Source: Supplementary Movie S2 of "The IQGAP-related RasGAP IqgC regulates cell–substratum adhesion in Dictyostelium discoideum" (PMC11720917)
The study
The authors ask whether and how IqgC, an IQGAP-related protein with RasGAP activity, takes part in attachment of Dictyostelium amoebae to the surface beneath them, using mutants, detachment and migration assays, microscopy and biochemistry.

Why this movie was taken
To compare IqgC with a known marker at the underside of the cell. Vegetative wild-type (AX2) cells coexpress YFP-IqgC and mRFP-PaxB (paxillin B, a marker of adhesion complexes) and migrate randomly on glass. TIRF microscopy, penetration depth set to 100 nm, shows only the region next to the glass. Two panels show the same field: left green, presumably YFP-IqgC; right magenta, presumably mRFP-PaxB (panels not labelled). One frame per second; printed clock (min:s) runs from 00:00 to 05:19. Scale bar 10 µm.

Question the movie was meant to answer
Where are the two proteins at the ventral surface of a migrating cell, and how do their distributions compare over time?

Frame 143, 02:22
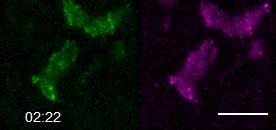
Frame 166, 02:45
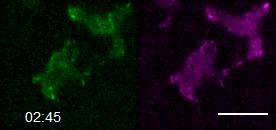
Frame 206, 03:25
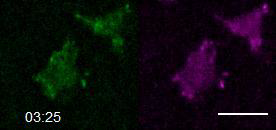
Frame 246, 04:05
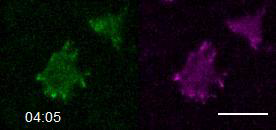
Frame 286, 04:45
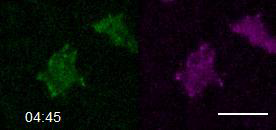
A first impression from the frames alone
Composition seems polarised: IqgC-weighted grips at the rear, PaxB-weighted contacts at the front. Seen: PaxB dominates the far process tip from 02:22 and the new patches at 02:16 and 04:15. The trailing end keeps an IqgC spot after its PaxB has mostly gone (about 03:25), and the next rear focus is IqgC-rich from about 03:29 to 04:30 while PaxB there is not enriched. Earlier, the retracting strip edge also carried IqgC-rich puncta with weaker PaxB (00:27-00:40). Inference: IqgC share may rise with adhesion age, load or approaching release, perhaps coupling local RasGAP activity to retraction. The lower cell's flanking focus, which loses IqgC before PaxB near 05:00, is a counterexample, so the rule would not be universal.

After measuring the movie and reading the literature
One cell: paxillin-weighted front, IqgC-weighted rear
In one of two measured amoebae, newly touched-down front regions carry much paxillin B but little IqgC while the trailing end is comparatively rich in IqgC; the other cell does not show this clearly, and the cause is untested.

Dictyostelium amoebae hold the glass through short-lived foci containing paxillin B (PaxB) and, slightly later, the RasGAP IqgC. The first reader thought that front contacts are PaxB-weighted and rear grips IqgC-weighted, and guessed that IqgC share grows with age, load or approaching release.

The tests this needs are mostly missing. Only one movie has both proteins, the fluorophores are never swapped, and load and Ras activity are not visible. The nearest substitute, YFP-IqgC and YFP-PaxB in separate movies, went against an IqgC-specific age effect: PaxB brightens with contact age at least as strongly.

What is seen holds in 1 of 2 cells. In the upper cell the rear quarter exceeds the front quarter in IqgC:PaxB by about 2.2-fold between 02:22 and 04:30, in 17 of 17 sampled frames of that one cell. Shifting a channel by a pixel or changing background does not remove it. The tip and both touchdown patches are PaxB-weighted, and the trailing tip keeps IqgC while PaxB fades (79/52, then 56/24). Two details fail: PaxB is enriched at the second rear focus, and in the early strip both proteins peak together. The lower cell shows almost no regional ratio change with age.

The polarity is mainly a broad gradient over the ventral surface, which foci largely follow, so "grips of different composition" is too narrow. With contact age in this cell, IqgC rises 1.25 log2 units and PaxB 0.33. One fan at a fixed place changed from PaxB-weighted to near the cell average in 60-100 s, then fell partly back. A nearby patch stayed PaxB-weighted for over 100 s. Slow IqgC loading after touchdown is my inference for this cell, at about 40%; cell-front identity and optical effects remain open, and age, position in the cell and position in the field are confounded.

Release is not supported: the interior ratio does not climb before detachment, and the paper's mean focus curves end with IqgC below PaxB.

The paper, whose Fig. 1c shows these same cells, reports PaxB preceding IqgC by 4 s; its traces are normalised per focus, which hides ratios. I found no report of a front-rear IqgC:PaxB gradient. The nearest relative in kind is posterior talin A against anterior talin B. This is a single-cell lead; ratio images of the authors' eight cells plus a fluorophore swap would settle it.

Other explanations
1. Front-rear identity of the cell, independent of age (e.g. IqgC following talin A or rear cortex) - about 25%. For: front stays PaxB-weighted past 100 s, the fan falls back; talin A is posterior in print and in the IqgC interactome. Against: the fan gained IqgC share while near the front. Confounded with age in one cell.
2. Optical or fluorophore effects (488/561 illumination gradient, unequal TIRF depth, bleaching, mRFP maturation) - about 20%. For: x > 115 px is always PaxB-weighted; no fluorophore swap; dim and edge pixels are PaxB-weighted in both cells; YFP-PaxB rises with age like YFP-IqgC. Against: the fan changes at a fixed place; a PaxB-weighted patch also lies at far left (IqgC 8-12, PaxB 17-27, f140-150), though dim and perhaps another cell; background is flat; a large depth difference should make PaxB dim, yet the tip is very bright (38/125).
3. Cells of different expression meeting at the right edge - about 10%. For: the front leaves the field; patches start detached. Against: one plasmid carries both cassettes; tip and patch become continuous with the body.
4. Release- or load-driven IqgC enrichment - about 5%. For: one trailing tip. Against: release alignment and Fig. 1d, where mean IqgC ends below PaxB.

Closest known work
Nearest for this protein pair: PMC11720917 (source, opened): PaxB about 4 s before IqgC in foci; same order, no regional ratio, opposite late trend. Nearest in kind: PMC6449030 (passages opened): talin A posterior, talin B anterior, including vegetative cells; same kind of adhesion-protein polarity, different proteins. Left as new: a regional front-rear IqgC:PaxB gradient, in one cell.
PMC12871552 (passages opened): review; repeats the 4 s order and reports weak IqgC in hyaline zones of leading pseudopodia; no rear enrichment in the passages read.
PMC12340833 (passages opened): PaxB foci with or without VinB differ in lifetime; no IqgC in passages read.
PMC10983970, PMC13299636 (keyword passages opened): background, no such ratio found.
PMC8855053 (search result only): trailing-edge protein Teep1; not IqgC.

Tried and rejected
Rejected as sole cause: misregistration, background offset or slope; clipping and repeated frames; dimness in the upper cell (matched intensity); static illumination (fan changes at a fixed place). Went against the finding: approach to release as driver; PaxB not enriched at the second rear focus; foci-only polarity; same-fluorophore S1/S8 comparison and lower cell. First focus analysis by total intensity found foci contrast similar along the axis (IqgC 1.54-1.59, PaxB 1.27-1.47); local-excess ratios agree that foci largely follow the region. S3 is no clean control because LimE marks the front.

